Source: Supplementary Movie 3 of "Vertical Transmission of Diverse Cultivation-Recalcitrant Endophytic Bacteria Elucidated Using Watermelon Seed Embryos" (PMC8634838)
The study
The authors examine bacteria associated with stored, dry watermelon seeds (mainly cultivar Arka Manik). They compare seed coat, perisperm (the thin membrane adhering to the embryo), excised embryos and seedlings grown in vitro, using culturing, microscopy and 16S rRNA sequencing.

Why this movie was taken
It belongs to a series of live recordings of seed washings, seed coat homogenate, perisperm and embryo tissue. Here perisperm tissue from surface-sterilized seeds (one per 50 µl; 10 µl sample under a 22 × 22 mm cover glass) is viewed by bright-field microscopy at 1000× magnification. No stain or fluorescent marker is mentioned, so colours do not report a label. Single panel, no scale bar. The printed clock runs from 00:00:00 to 00:00:30, read as 30 s. The field of view differs between the first and last frames. The cultivar and exact sterilization treatment are not given in the caption.

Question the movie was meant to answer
Are bacteria visible in perisperm tissue after seed surface sterilization, and if so, how many, where, and do they move?

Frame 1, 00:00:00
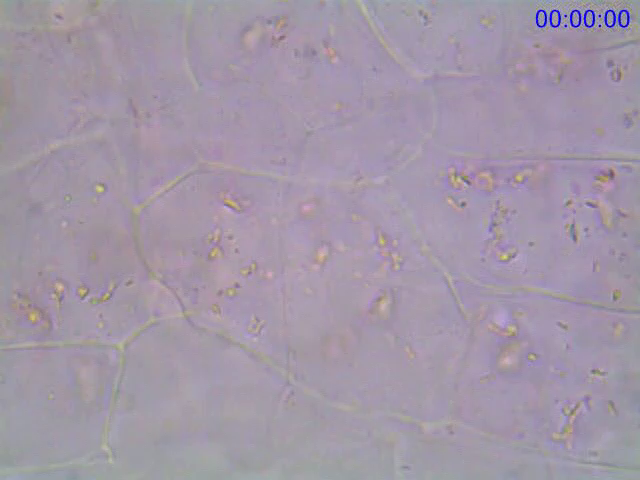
The tissue is watermelon perisperm, the thin envelope between seed coat and embryo. In cucurbits it is the remnant of the nucellus, usually joined to a thin residual endosperm, and other work shows that this envelope limits what reaches the embryo and restrains the radicle until germination. Bacteria lodged here would sit beneath the seed coat, largely out of reach of a surface sterilant and well placed to colonise the seedling. The movie asks whether such bacteria are present, where they lie, and whether they move.

The envelope's cells still hold together as a sheet: thin walls meet at junctions and enclose large polygonal to elongated cells, some walls fading as they leave the focal plane. Within these outlines lie dozens of refractile bodies, many dot-like or short and rod-shaped, singly or in small clusters, and few follow the walls. Their shapes fit bacteria, and their placement suggests they occupy cell interiors, although in projection they could lie on the surface or between cell layers. Without a stain, some, especially the larger rounded ones, could equally be oil droplets, protein bodies or remnants of cytoplasm. One frame cannot show motility, and visible bacteria need not be alive, since sterilant-killed cells can keep their shape.

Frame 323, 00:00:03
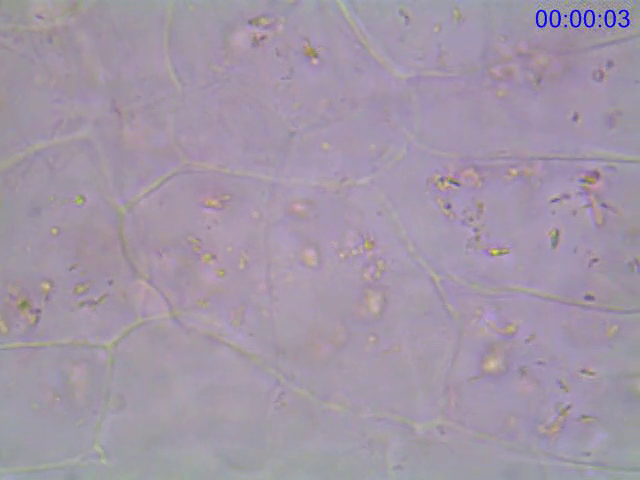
Small rod-like bodies inside the perisperm cells are loose enough to turn, while the tissue around them stays intact. In the cell on the far side of the oblique wall, one elongated body swings from steep to diagonal and back to nearly upright within three seconds, and another below the granular cluster rocks but ends close to where it began. Several larger rounded or curved bodies hold their places relative to the walls, so they are probably stuck to cell remnants or are storage material.

The whole sheet shifts slightly and focus wavers, but neither would rotate one body independently of its neighbours. The loose rods therefore probably sit in fluid, within the cell outlines or just above or below them. Reversing rotation without clear net travel is what Brownian motion does to micrometre-sized rods in water, and confined, weakly motile bacteria could look similar. No directed swimming is evident, so this supports free particles of bacterial shape but not yet living, motile cells.

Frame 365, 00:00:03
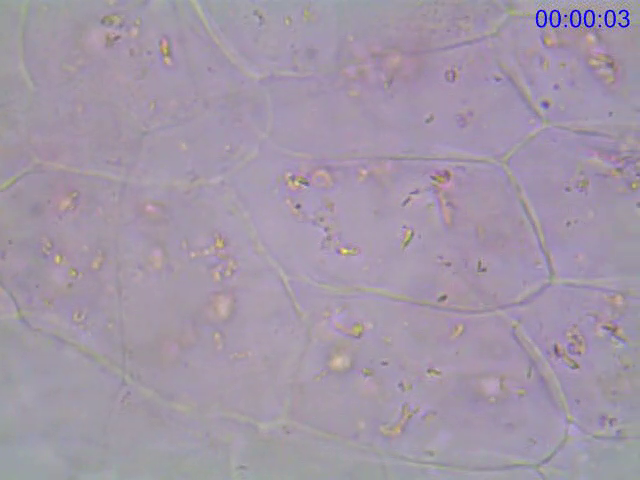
The view moves along the perisperm sheet, and the newly exposed cells also contain small dot-like and rod-like bodies, so these are spread across many cells, though unevenly. The cell with the granular cluster can now be followed around most of its boundary to its far junctions. Its walls and contents shift together, so this shared displacement comes from moving the specimen and is not swimming.

Against that shared movement, a few bodies still turn on their own within less than a second. Near that cell's far corner, two slender bodies lying side by side become an L-shaped pair, and a short body beside the lower wall tilts from nearly flat to oblique. The pair also sharpens, so tilting through the focal plane may add to its change in shape. Two rods jostling in fluid, or loosely joined, would look like this. The large elongated body and most clusters keep their places, consistent with attachment. No body crosses a wall or travels steadily, so thermal motion remains sufficient.

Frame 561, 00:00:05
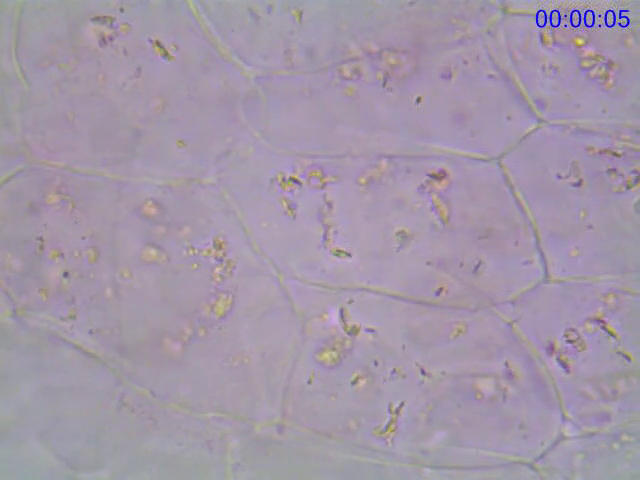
The perisperm holds these bodies at several depths, and some remain free to turn. As focus moves through the sheet, a faint wall crossing the large neighbouring cell disappears, probably because it belongs to another cell layer. In the cell below the central one, a blurred globule resolves into a granular aggregate and more short rods come into view. Their appearance is therefore a change of depth, not arrival or growth.

Beside that aggregate, a curved body swings from a shallow slant to nearly upright in about a second while its lower end stays put, as expected if it is tethered there or made of two rods joined at an angle. A short rod next to it tips from steep to almost flat. The nearby wall and aggregate do not turn with them, so focus alone is a poor explanation. Neither body travels steadily, so Brownian rotation still suffices, and bacterial identity and viability remain open.

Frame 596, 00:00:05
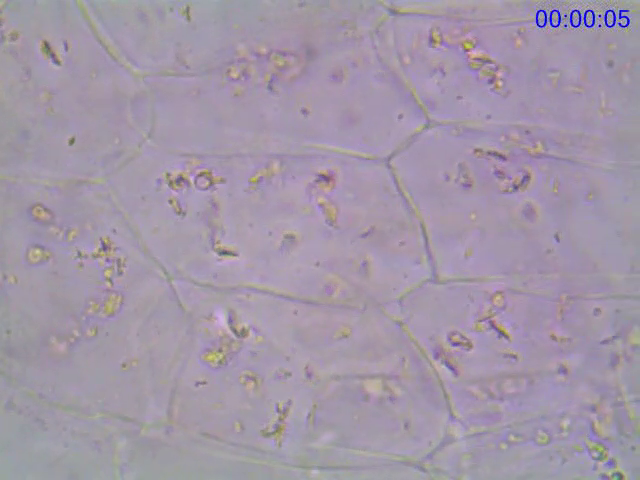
The perisperm holds a mixed population: small bodies that still turn on their own, and others that look more like seed reserves. As the view moves further along the sheet, walls and most clusters travel together, so that shift is specimen movement. A short rod newly exposed in the next cell swings from shallow to steep within a second but barely changes its distance from the nearest wall junction. In the cell below it, another rod tips toward flat. A dot in the upper cell is displaced toward the lower wall, by roughly its own size, while the walls hold their level. That is modest enough for diffusion in fluid, and it is not a sustained run.

With a small focus change, one body in the central cell resolves into a bright-centred ring, and round refractile globules appear in a cell near the sheet's edge. These are probably oil droplets or other reserves, so not every body should be counted as a bacterium.

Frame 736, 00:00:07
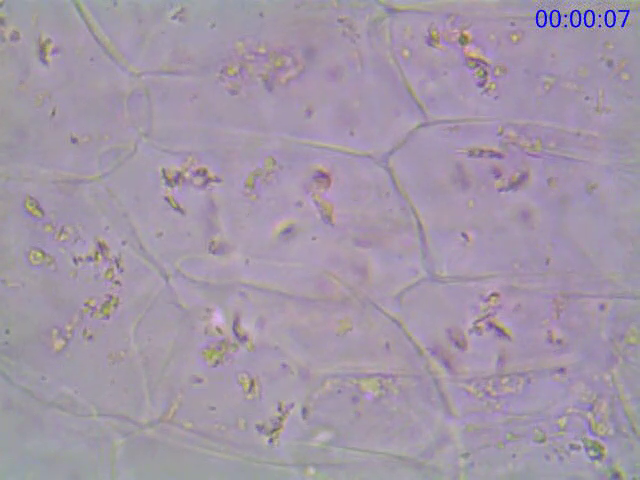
The perisperm cells have depth, and loose rods keep turning between their walls. As focus shifts, mostly in one quick step, faint contours appear: a narrow loop along the central cell's lower wall, a curved line in the cell below and a small oval at a nearby junction. They are probably sloping wall edges, small gaps between cells or an overlapping layer, which makes it harder to place any body inside a particular cell.

Once focus is steadier, a slender rod beside the central cell's curved globule turns from oblique to almost flat in well under a second, then is lost from view. A thicker body nearby tilts from steep to shallow without leaving its place, while walls and clusters do not turn. This again fits Brownian rotation, with the slender rod probably drifting or tipping out of focus. The ringed body loses its bright centre in the quick focus step and begins to regain it by the end, and a granular strand beside it resolves for a time into small ringed globules. Refractile droplets would behave this way, but that does not prove they are oil.

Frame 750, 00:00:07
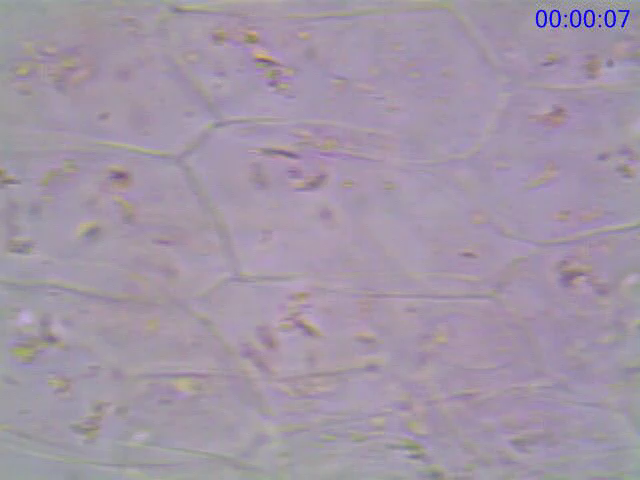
The perisperm's cell network continues intact into the next part of the sheet, and the newly exposed cells also hold clusters and isolated bodies. The large cell beyond the central one can now be traced almost all the way round, with further polygonal neighbours past its far junctions, so these contents are widespread rather than confined to one damaged cell.

Just before the view moves, a short rod in that large cell steepens and a small body in the cell above the central one turns more upright, while nearby walls keep their angles. Both fit the Brownian turning already described. A blurred body in the central cell also sharpens into a short rod, probably by tilting or drifting into focus.

Walls, clusters and loose bodies then shift together. Because the whole slide carries tissue and fluid alike, this shows neither swimming nor attachment. Motion blur stretches small bodies along the shift, so their apparent lengths cannot be trusted while the view moves. The slender body near the large cell's upper wall is different: it is already long in the last still moment, so it is a truly elongated body or several rods end to end.

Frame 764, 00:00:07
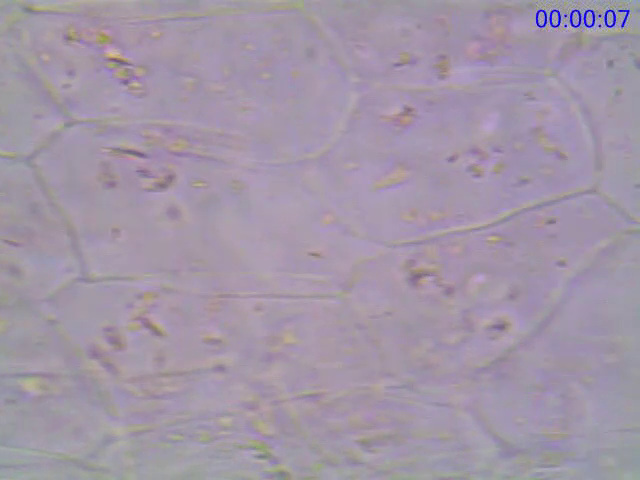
The perisperm carries these small bodies into cells further along the sheet, and unevenly: one newly outlined cell, closed by a curved far wall and a clear junction, holds a loose group of dots and short rods in its middle, while the neighbour across its thick lower wall has scattered bodies and one dark body with a bright surround. The group could be a small bacterial colony, but remnants of cytoplasm or storage particles could look the same, and the bright surround is probably refraction.

Over this fraction of a second, the group keeps its arrangement and travels with the walls as the specimen moves. No body clearly turns or swims on its own, but the view is moving fast enough to blur small bodies, so slight turns would be hidden and the interval is too short to show that anything is attached.

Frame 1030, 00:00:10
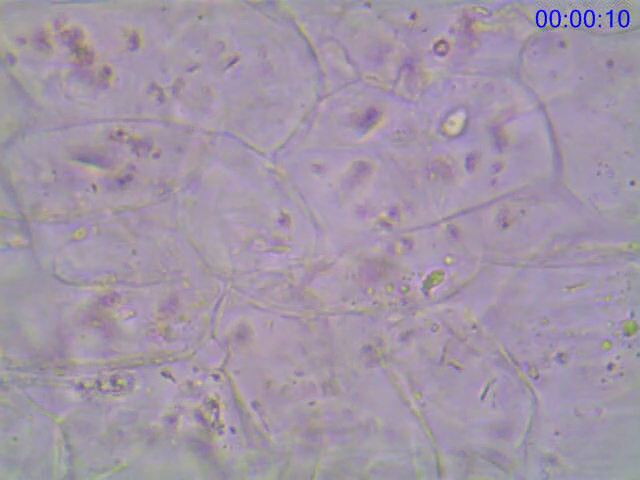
The perisperm is more than one cell layer thick, and its small bodies lie at different depths within it. The view stays almost in place while focus moves through the sheet: the central cell's straight lower wall gives way to rounded, overlapping outlines, and the large cell's curved end draws into a pointed junction, so walls slope and layers overlap.

In the cell holding the loose group, the far and lower walls stay recognisable while the dots and rods sharpen and then blur. A bright spot resolves into a dark-rimmed oval only later, so it lies at another level. Bodies at several depths between the same walls strengthen the case for contents inside the cell. The oval is probably an oil droplet or similar reserve.

Beside the lower wall, short rods change their angles; in the large upper cell, slender rods keep rearranging, though focus adds to both changes. The loose group largely keeps its layout. Newly focused parallel rods in a lower cell fit bacterial shape. None makes a sustained run, so Brownian motion still suffices.

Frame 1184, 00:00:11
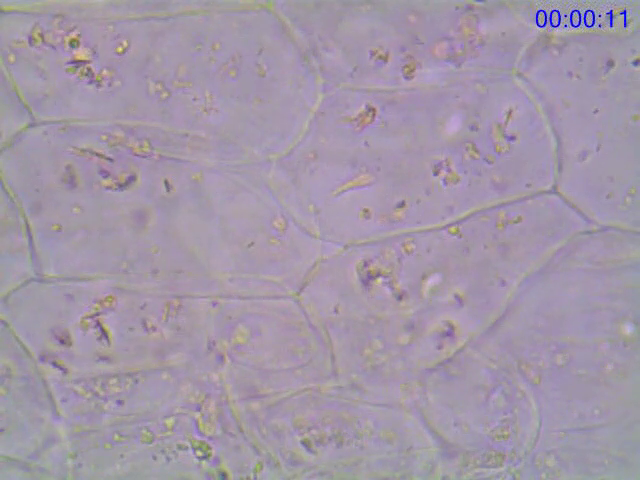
The perisperm cells prove to be closed polygonal compartments, each with its own scattered contents. As focus passes quickly to another level and then drifts more slowly, the overlapping outlines give way to crisp walls meeting at three-way junctions. In the cell with the loose group, smooth, blurred bodies resolve into short rods, a tapered splinter and a branched aggregate, while the bright oval dissolves into a diffuse glow, confirming that it lies at another depth.

The group's separate rods and a granular globule now lie closer together, and several touch or overlap in one irregular clump by the end. Loose bodies jostled into contact would do this, though a small change of level may exaggerate it. The clump could be bacteria massed together or stuck to debris, but shrunken cytoplasm or reserve material fits as well, and the tapered splinter looks less like a bacterium than the even-width rods.

Once sharp, the splinter and larger clumps keep their places and the splinter its angle, but under a second is too short to show attachment. A short dark rod near the group turns from diagonal to nearly flat and then contracts to a small blurred body, as tilting out of the focal plane would do. Nothing swims across a cell.

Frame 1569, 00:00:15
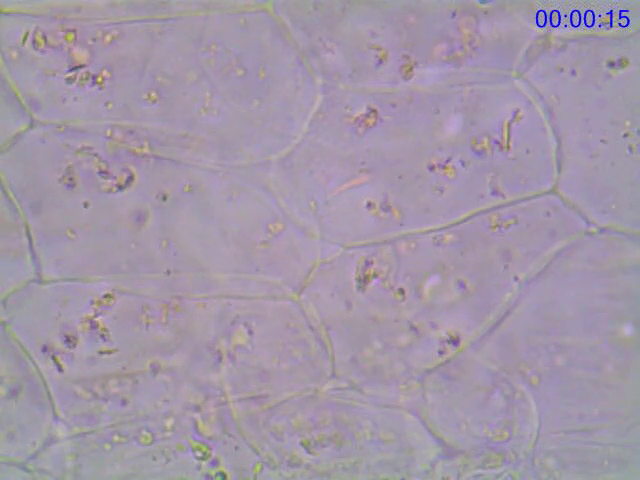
The perisperm shows a second network of walls when focus leaves this level for its farthest point at about 13.5 s. Thin, faint walls with their own three-way junctions cross obliquely over the outlines of the cells already followed, so another cell layer lies above or below them. The walls of the upper cells fade there while the oblique wall of the lower cell stays crisp, so the sheet is probably also tilted or curved, and bodies seen together need not share one depth.

When focus returns, the splinter and the larger clumps in several cells reappear in about the same places beside the same walls. They have not drifted far, but large bodies diffuse slowly, so this does not show that they are attached.

Small bodies do not all return to their old arrangement. Just above the lower wall of the splinter's cell, a slender rod or joined pair is distinct at 14 s, then gives way within a second to a compact pair and then a looser cluster. In the far cell beyond the splinter's, two separate dark bodies end up side by side. Focus does not return exactly, so tilting and depth may contribute, but free drift in fluid is the likeliest cause. None makes a visible run.

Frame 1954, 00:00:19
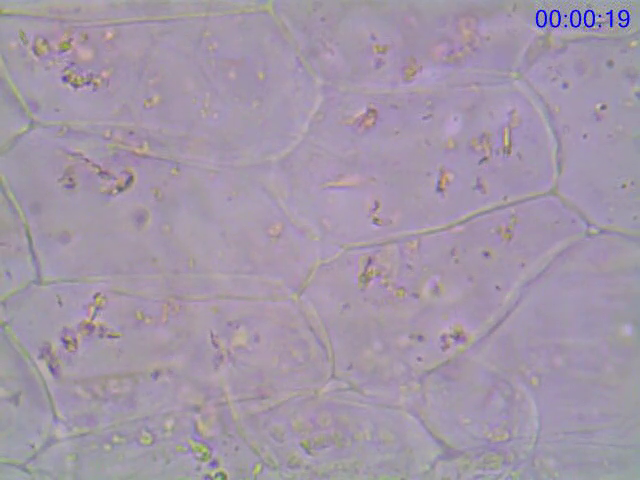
The perisperm cells hold enough free fluid for whole clumps to turn, not just single rods. The walls stay in place and focus is nearly steady, making this a cleaner test than earlier intervals. In the splinter's cell, a clump near the middle swings from almost flat to steep, through roughly 75 degrees, fastest between about 16 and 17.5 s, while the splinter turns more gradually from oblique to nearly flat. Large bodies are therefore not all fixed to the walls: at least these two can rotate.

A granular cluster beside the upright rod first touches it and then separates, and a short dark body shifts to the cluster's lower side. Across the lower wall, another clump changes from flat to roughly upright, and dots in the far cell rearrange.

Neighbouring bodies turn differently, which argues against bulk flow, and none makes a sustained run: straight stretches in the small bodies' paths are no commoner than random stepping would give. Thermal motion of loose aggregates therefore remains sufficient; whether they are bacteria or cell debris is still unresolved.

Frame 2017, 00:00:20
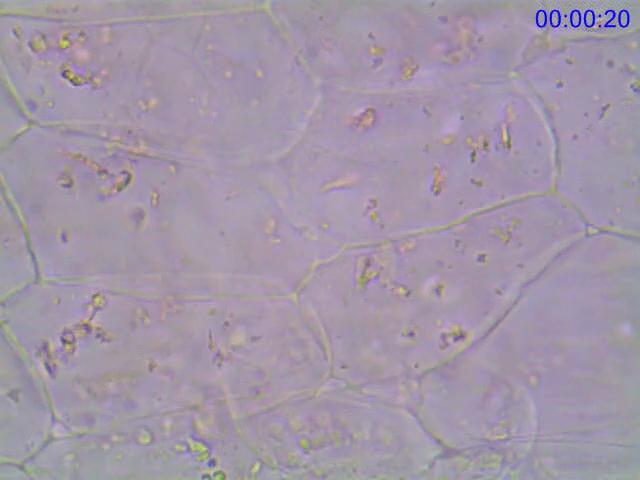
Loose bodies in the perisperm keep turning in three dimensions, and their turns reverse. In the far cell beyond the splinter's, a compact dark body lengthens into a slender rod or joined pair, dips past flat and then swings to steep, all in about 0.4 s and with little net travel. A rod tipping from partly end-on into the focal plane and then rotating would look like this. Two bacteria joined end to end would fit, but so would an elongated fragment.

In the splinter's cell, the splinter tilts back from nearly flat toward oblique, undoing part of its earlier turn, as random thermal rotation would. Below the granular cluster, a dark body becomes more compact and upright, while another body nearer the lower wall flattens. Upper walls soften slightly, so focus contributes to their sharpness, but it cannot turn neighbours in different directions. The upright rod beside the cluster barely changes angle, so it may be attached. No sustained swimming is visible.

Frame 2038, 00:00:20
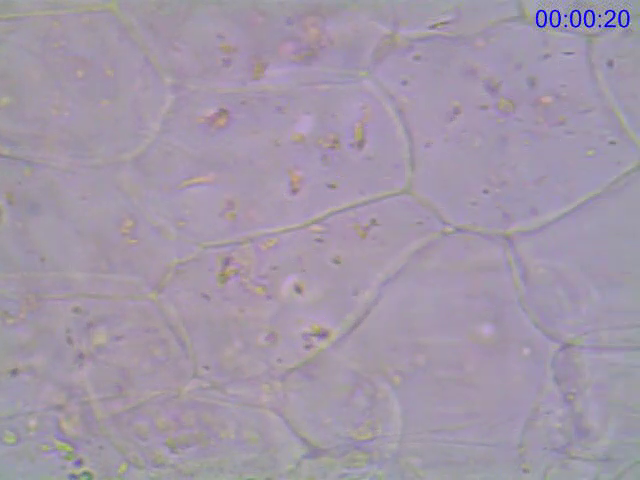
The perisperm cells are loaded very unequally, even when they share a wall. As the view moves along the sheet, the dotted cell beyond the splinter's cell closes into a complete polygon holding many dots, short rods and a ring-like body, which is probably a reserve droplet. The large cell below it is almost clear, with only a few faint spots. Particles floating over the tissue should lie above both cells, so this contrast favours contents held within individual compartments, though part of the clear cell may be out of focus. The dotted cell has further neighbours, so the sheet and its loaded cells extend beyond it.

The splinter and upright rod keep their angles while travelling with the walls. In the cell below the splinter's, a small body goes from fairly upright to almost flat, and a dark body within a bright surround changes its tilt. A dark body beneath the granular cluster fades, probably through depth. These are again small turns, without swimming or wall crossing.

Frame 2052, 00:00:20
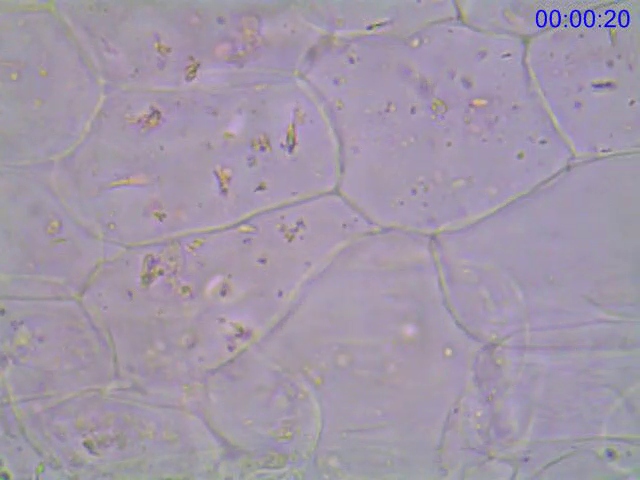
The perisperm's sharp contrast in loading extends further: the next cell past the dotted one also holds a dark rod and scattered dots, while the cells across the lower walls stay almost clear. Because this lasts as focus shifts slightly and the walls sharpen, depth alone is a less likely reason for the clear cells, although contents at other levels could still be missed.

The same focus change shows that several clumps are composite. In the cell below the splinter's, a branched body resolves into a loose group of small grains, and the clump in the middle of the splinter's cell now looks like slender elements lying side by side. Aggregated bacteria would fit, as would fragmented cytoplasm or reserves. The dark body beneath the granular cluster returns, supporting depth as the reason it faded.

The newly exposed rod levels slightly, and the body in the bright surround becomes more upright, partly perhaps through focus. Otherwise contents travel with the walls, and nothing visibly swims.

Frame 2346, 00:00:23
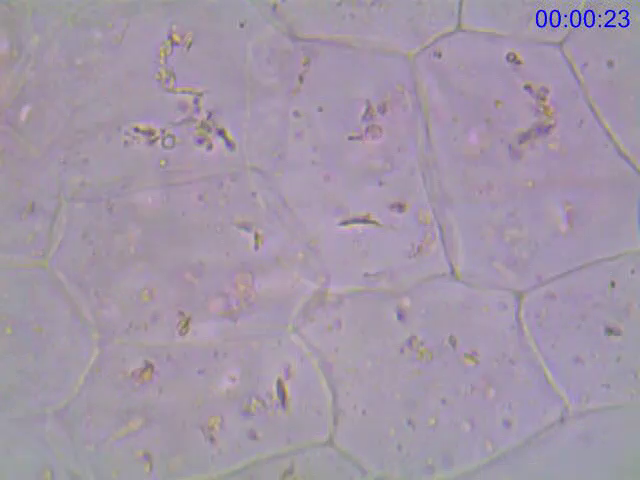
The perisperm contents include flexible assemblies as well as single particles. With the walls almost still until the final shift, the grain group in the cell below the splinter's changes from a branched cluster to a short beaded string and then a bent one, yet its grains stay close together. Loosely joined bacteria would behave this way, as would granules held by cytoplasmic remnants.

The splinter tilts from nearly flat to oblique, while the dark rod beyond the dotted cell swings both ways. The dotted cell's small bodies keep reshuffling, but none visibly enters the clear cells, strengthening the case for containment within compartments. These unsynchronised, reversing motions still fit Brownian movement.

The view then moves to cells above, where one holds a long, kinked chain of beads and short rods beside a ring, and its neighbour a dark, pointed sliver. The chain is suggestive of bacteria, but its irregular elements could also be shrunken cytoplasm with reserves; the sliver looks more like a fragment or crystal.

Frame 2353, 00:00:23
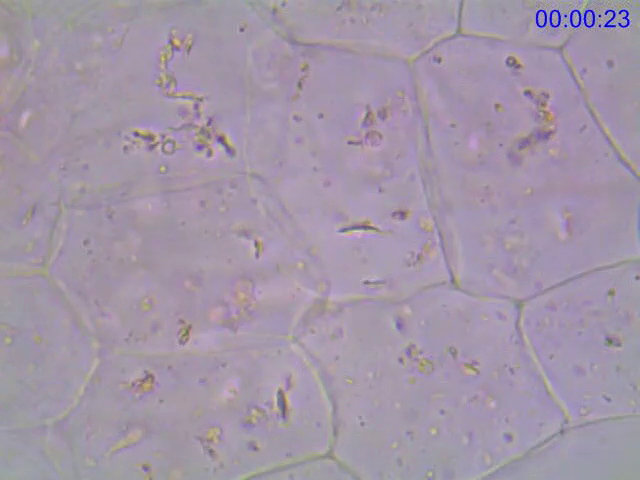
The perisperm's long chain behaves as one joined structure rather than as separate drifting rods. In the upper cell, its kinks, beads and neighbouring ring keep their arrangement over this fraction of a second, and the pointed sliver in the next cell holds its angle. The interval is too short to prove attachment, and linked bacteria or a strand of dried cytoplasm carrying granules would both look this way.

A slender rod between the sliver and the lower wall turns from a faint line into a sharp, dark one without changing angle, so it has probably come into focus rather than arrived. Its even width fits bacterial shape better than the tapered sliver does. Across that wall, one body in a grain cluster resolves into a rounded globule, more like a reserve droplet, while a dark dot beside it becomes distinct.

Walls and contents otherwise shift together, slightly unevenly because the specimen moves during image capture, so the sheet need not be stretching. Nothing visibly swims.

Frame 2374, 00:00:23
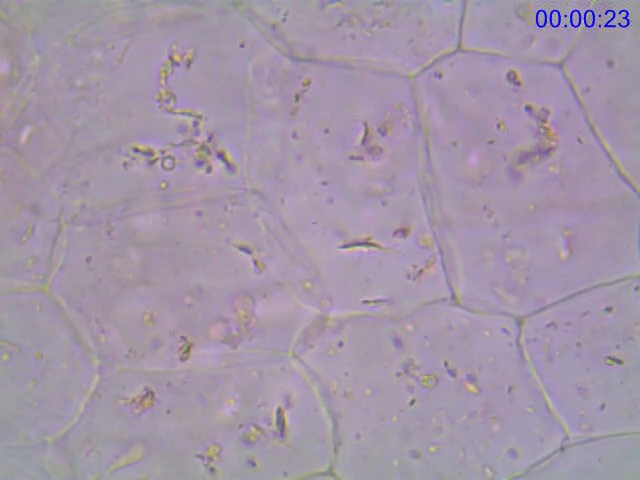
The perisperm's small bodies include two slender ones lying almost end to end that tilt differently in fluid. In the cell below the chain's cell, the lower one swings from nearly upright to oblique and broadens into a softer patch, while the upper one sharpens from a blur into a dark rod; neither travels far relative to the nearby wall. Two neighbouring rods tipping independently would do this, and so would a see-saw tilt of one bent or joined pair, so this short interval cannot say whether they are linked. A small focus change could explain the sharpness, but not the change in angle.

Across the sliver's lower wall, small dark rods become distinct within the grain cluster, probably through tilting or focus. In the next cell along, a blurred clump becomes a slender, nearly flat rod. The chain, ring and sliver keep their arrangement as the specimen shifts, supporting the view that the chain is joined. These small local turns still need only Brownian motion; nothing swims.

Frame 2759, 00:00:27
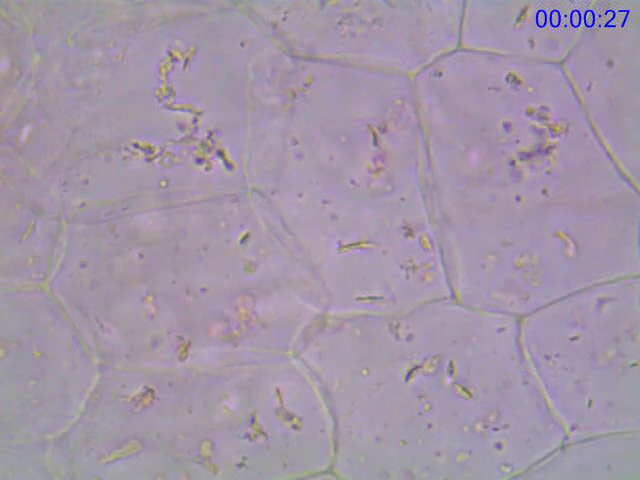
The perisperm's particles keep tumbling independently inside intact walls, and the longer view separates some that had lain close together. In the cell below the chain's cell, the two nearly touching bodies part within the first half second and then turn separately: the lower one repeatedly swings between flat and steep, then blurs into a rounded spot, while the upper one turns from flat to upright and on to oblique but stays a distinct rod. They are probably two neighbouring bodies.

The chain stays sharp and keeps its kinks for four seconds, so it is probably held together or attached. Its neighbouring ring fades between about 24 and 25 s and then stays faint while the chain does not change, suggesting a separate droplet moving in depth. The pointed sliver becomes a forked, segmented body, probably by rolling about its long axis, which weakens the idea of a simple crystal. In a lower cell, a thick upright rod becomes a thin stalk with a lumpy base, so it too is probably composite.

The slender rod near the sliver's lower wall only rocks back and forth. These unsynchronised, reversing turns still fit Brownian motion in fluid; nothing visibly swims, and bacterial identity and viability stay open.

